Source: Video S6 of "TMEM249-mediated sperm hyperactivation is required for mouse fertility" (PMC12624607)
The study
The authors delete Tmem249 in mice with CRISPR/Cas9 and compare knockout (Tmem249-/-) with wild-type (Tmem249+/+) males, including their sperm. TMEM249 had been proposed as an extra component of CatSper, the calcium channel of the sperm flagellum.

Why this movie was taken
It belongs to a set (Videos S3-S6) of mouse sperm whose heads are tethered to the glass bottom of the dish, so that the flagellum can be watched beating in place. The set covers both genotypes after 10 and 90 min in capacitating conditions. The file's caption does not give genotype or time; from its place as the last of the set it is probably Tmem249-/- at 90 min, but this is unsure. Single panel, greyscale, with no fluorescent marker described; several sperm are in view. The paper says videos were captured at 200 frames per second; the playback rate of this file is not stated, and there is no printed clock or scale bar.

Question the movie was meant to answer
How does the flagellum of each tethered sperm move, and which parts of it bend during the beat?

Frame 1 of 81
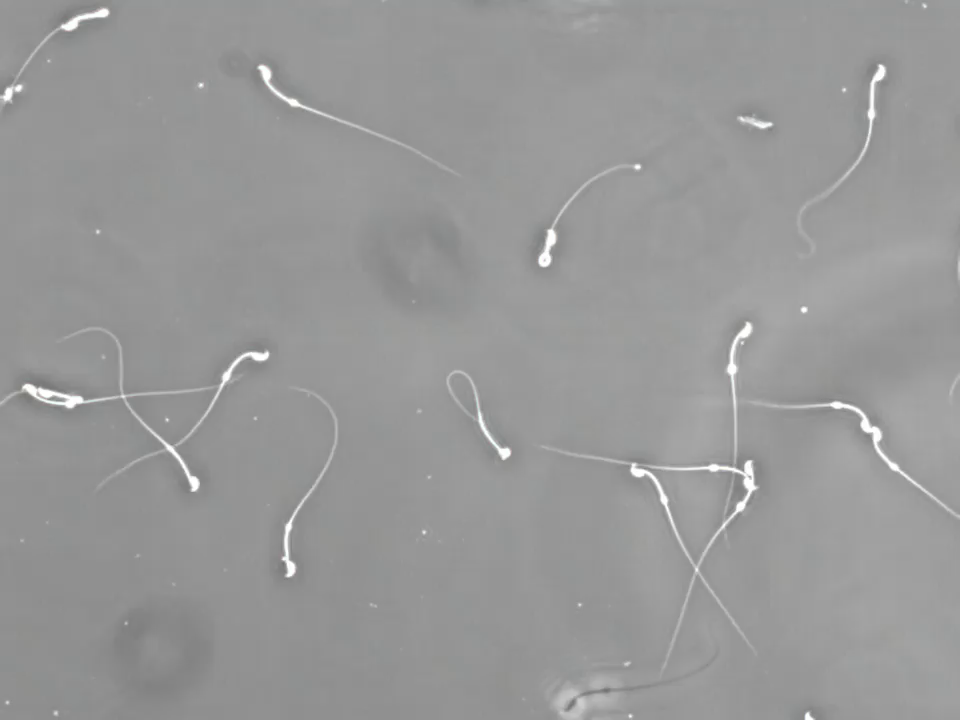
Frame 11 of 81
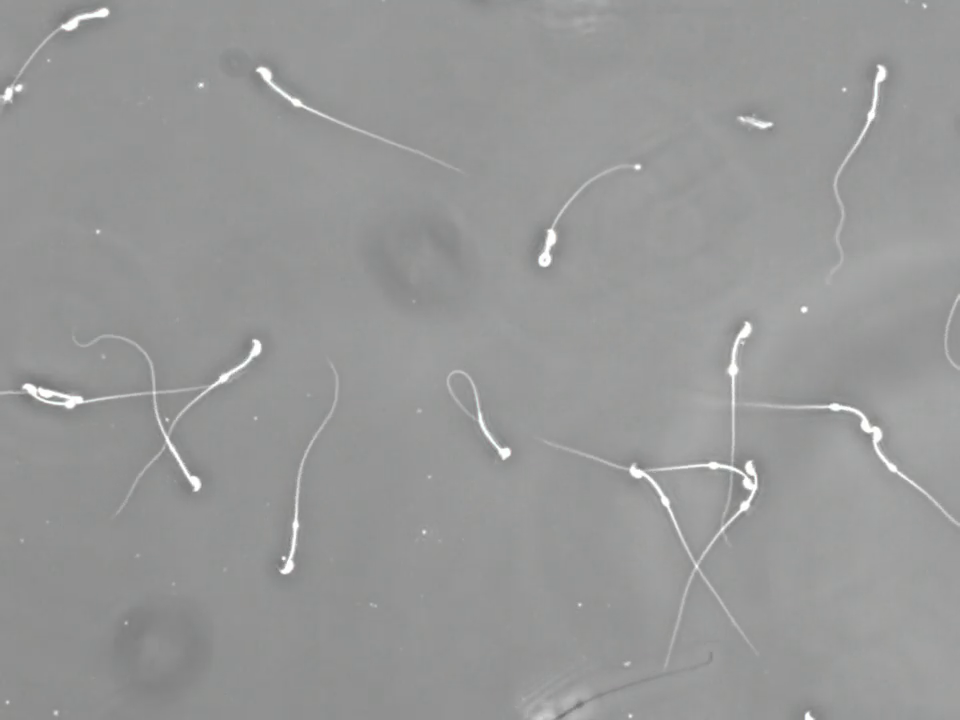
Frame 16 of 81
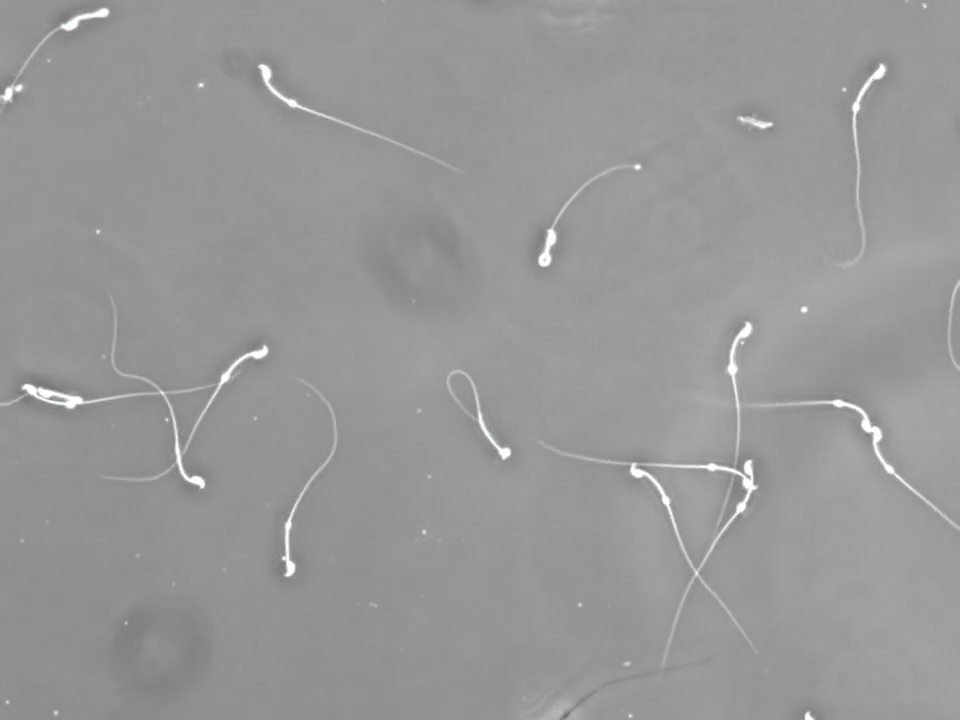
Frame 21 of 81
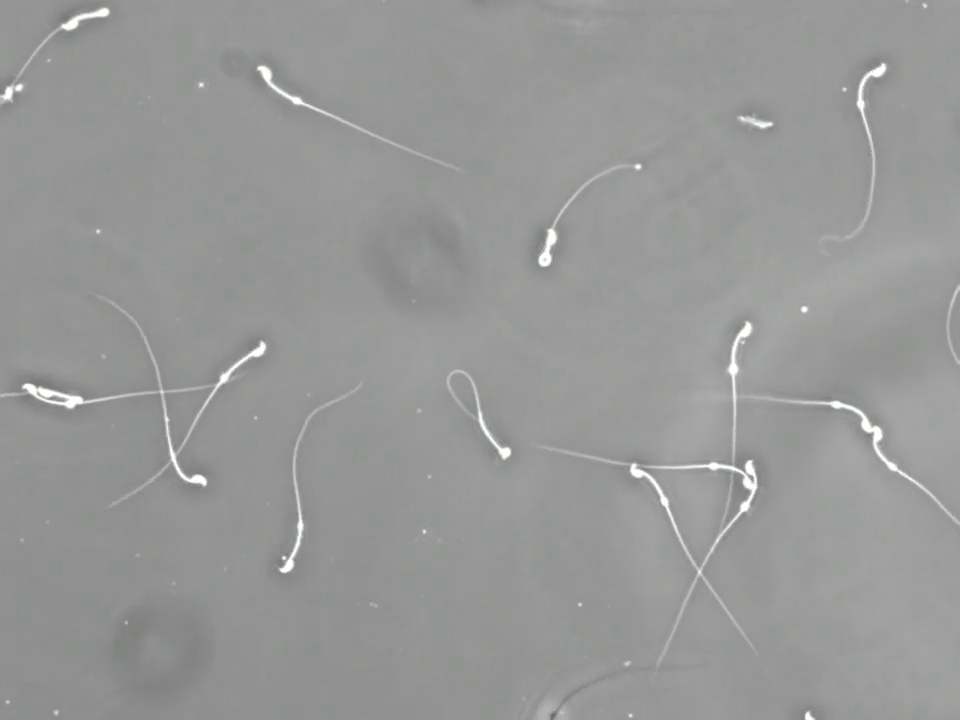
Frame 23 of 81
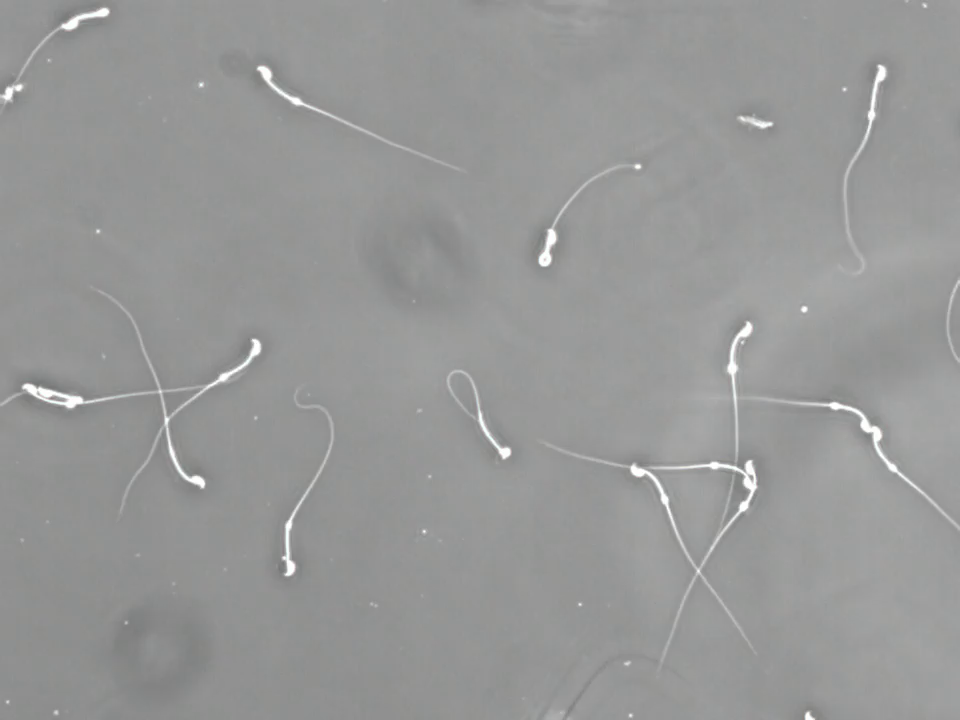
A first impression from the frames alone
The mean tail direction drifts steadily while the anti-hook midpiece arch declines. Seen: the head keeps its place, but the swept region of the principal piece moves progressively from one side to the other. The tip lies to one side in frames 1-21, is nearly central around 34-43, and is on the opposite side in 64-80, a shift of roughly half a tail length by eye. The neighbouring tethered cells show no comparable drift. My earlier tracing found the anti-hook arch falling from about 36 degrees in the first third to about 17 degrees later. Established: unequal bending can make a tethered sperm rotate slowly around its attachment. Inference: either the beat asymmetry relaxes within the recording, perhaps through falling calcium or changing dynein regulation, or the cell turns passively on a loose tether. A changing bias would make fixed-time comparisons between genotypes less safe.

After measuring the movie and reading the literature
Tethered sperm slowly pivots as a whole
One sperm stuck by its head turns steadily by about 34 degrees during the clip, head and tail together, which is the known pivoting of tethered mouse sperm; its midpiece also bent more at the start, but that does not explain the turning.

Tests that could not be run come first. The movie cannot show what drives the turn, calcium, or how loose the tether is, and the file samples the beat too sparsely for a torque analysis. One test came out partly against a purely passive, rigid turn: midpiece bend in this cell was probably larger in the first third.

The first reader saw the tail of the upright sperm swing from one side of its head to the other, and proposed a relaxing beat asymmetry or turning on a loose tether. The swing is real. In 57 unique frames of 81, the mean flagellar direction changes almost linearly from 103.7 to 81.0 degrees between the first and last thirds, or about 34 degrees per 80 frames. Three of three static cells turn less than one degree, and the lone left-hand cell shows no drift.

The head keeps its place but not its orientation. Its axis turns by 45+-7 degrees the same way, as do all tangents along midpiece and principal piece (25-47 degrees). The cell turns as a whole.

The arch difference is a separate matter. Among frames matched for distal tail shape, midpiece bend in the first third is 13 degrees more anti-hook than later (permutation p=0.004, circular-shift p=0.043), though the plain trend gives only p=0.115 by circular shift. After frame 27 there is no trend. The turning does not slow as the arch falls, so the arch does not explain it. The split was chosen after seeing the data, and this is one cell.

Turning is common in this set. Of 10 fully traced tethered cells, 5 turn clearly: this one, two in Video S3 and two in Video S5; another in S5 is borderline. The four clear turners in other movies turn with no trend in midpiece bend, so turning needs no change in bending. Genotypes are unstated, so I make no genotype comparison.

The source paper reports circular swimming of free knockout sperm (Fig. S4D-E) but not turning at the tether; Fig. 1J traces meet at a common node, probably through alignment. Figs S1-S3 do not show this experiment. The behaviour is already described: Babcock and colleagues report that many tethered mouse sperm spin about the attachment while others do not, with direction set by head side, and they despun images for analysis. Human sperm do the same.

What remains is practical: despin such movies before averaging waveforms. Changing calcium or dynein regulation is untested.

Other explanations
1) Relaxing beat asymmetry as the cause of the drift: about 3%. For: larger anti-hook bends in the first third. Against: the head itself turns, and the rate does not fall with the arch. 
2) A separate early change in midpiece bending, alongside the turn: about 60% real. For: matched-shape difference +13.1 deg, p=0.004 to 0.043. Against: post-hoc split, circular-shift p=0.115 for the raw trend, sparse sampling of the beat, no such trend in the lone cell L (+4.8+-4.4) or in any of 6 turning or possibly turning cells besides R and mmc4 B. 
3) Flow or contact with another cell: about 2%. Static and lone cells do not turn. 
4) Stage drift or repeated frames: below 1%. 
5) Rolling to the other side of the head: below 2%; hook stays on the same side in 16 of 16 frames viewed.
6) Incomplete sampling of slow beats mimicking turning: excluded for R by phase correction; it may inflate mmc6, whose adjusted SEs are 7-15 deg.

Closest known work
Nearest: PMC4354980 (opened; Babcock 2014): many mouse sperm tethered at the head rotate around the attachment ('spinning') and some do not; head side sets the direction through the asymmetric beat; images were 'despun' by 0.1 deg per frame for analysis. Same behaviour and species. Differs: not Tmem249 knockout. Left as new: at most the early midpiece difference in one cell. 
PMC5680276 (opened; human): tethered sperm revolve at 0-0.5 Hz, varying smoothly, rate set by second-harmonic amplitude and phase. 
PMC8159377 (opened; tethered mouse sperm): head can rotate about the tether; time-averaged tangent profiles are bent. 
PMC10055175 (opened): Tmem249/CATSPERtheta-null tethered waveforms; passages read do not mention turning.

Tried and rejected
Tracing the crossing pair failed at the crossing, so proxies were used. Tracing mmc6 without background subtraction followed debris and was discarded; repeated after median subtraction, every second frame. One batch run returned no output. My first view that the arch change was only weak was revised upwards after the matched-shape test. Not run: beat frequency and second-harmonic torque analysis, because shapes jump between unique frames and the file does not sample the beat at 200 frames per second; calcium, which the movie does not show; direction against head side across cells. Beat phase from principal components is approximate.

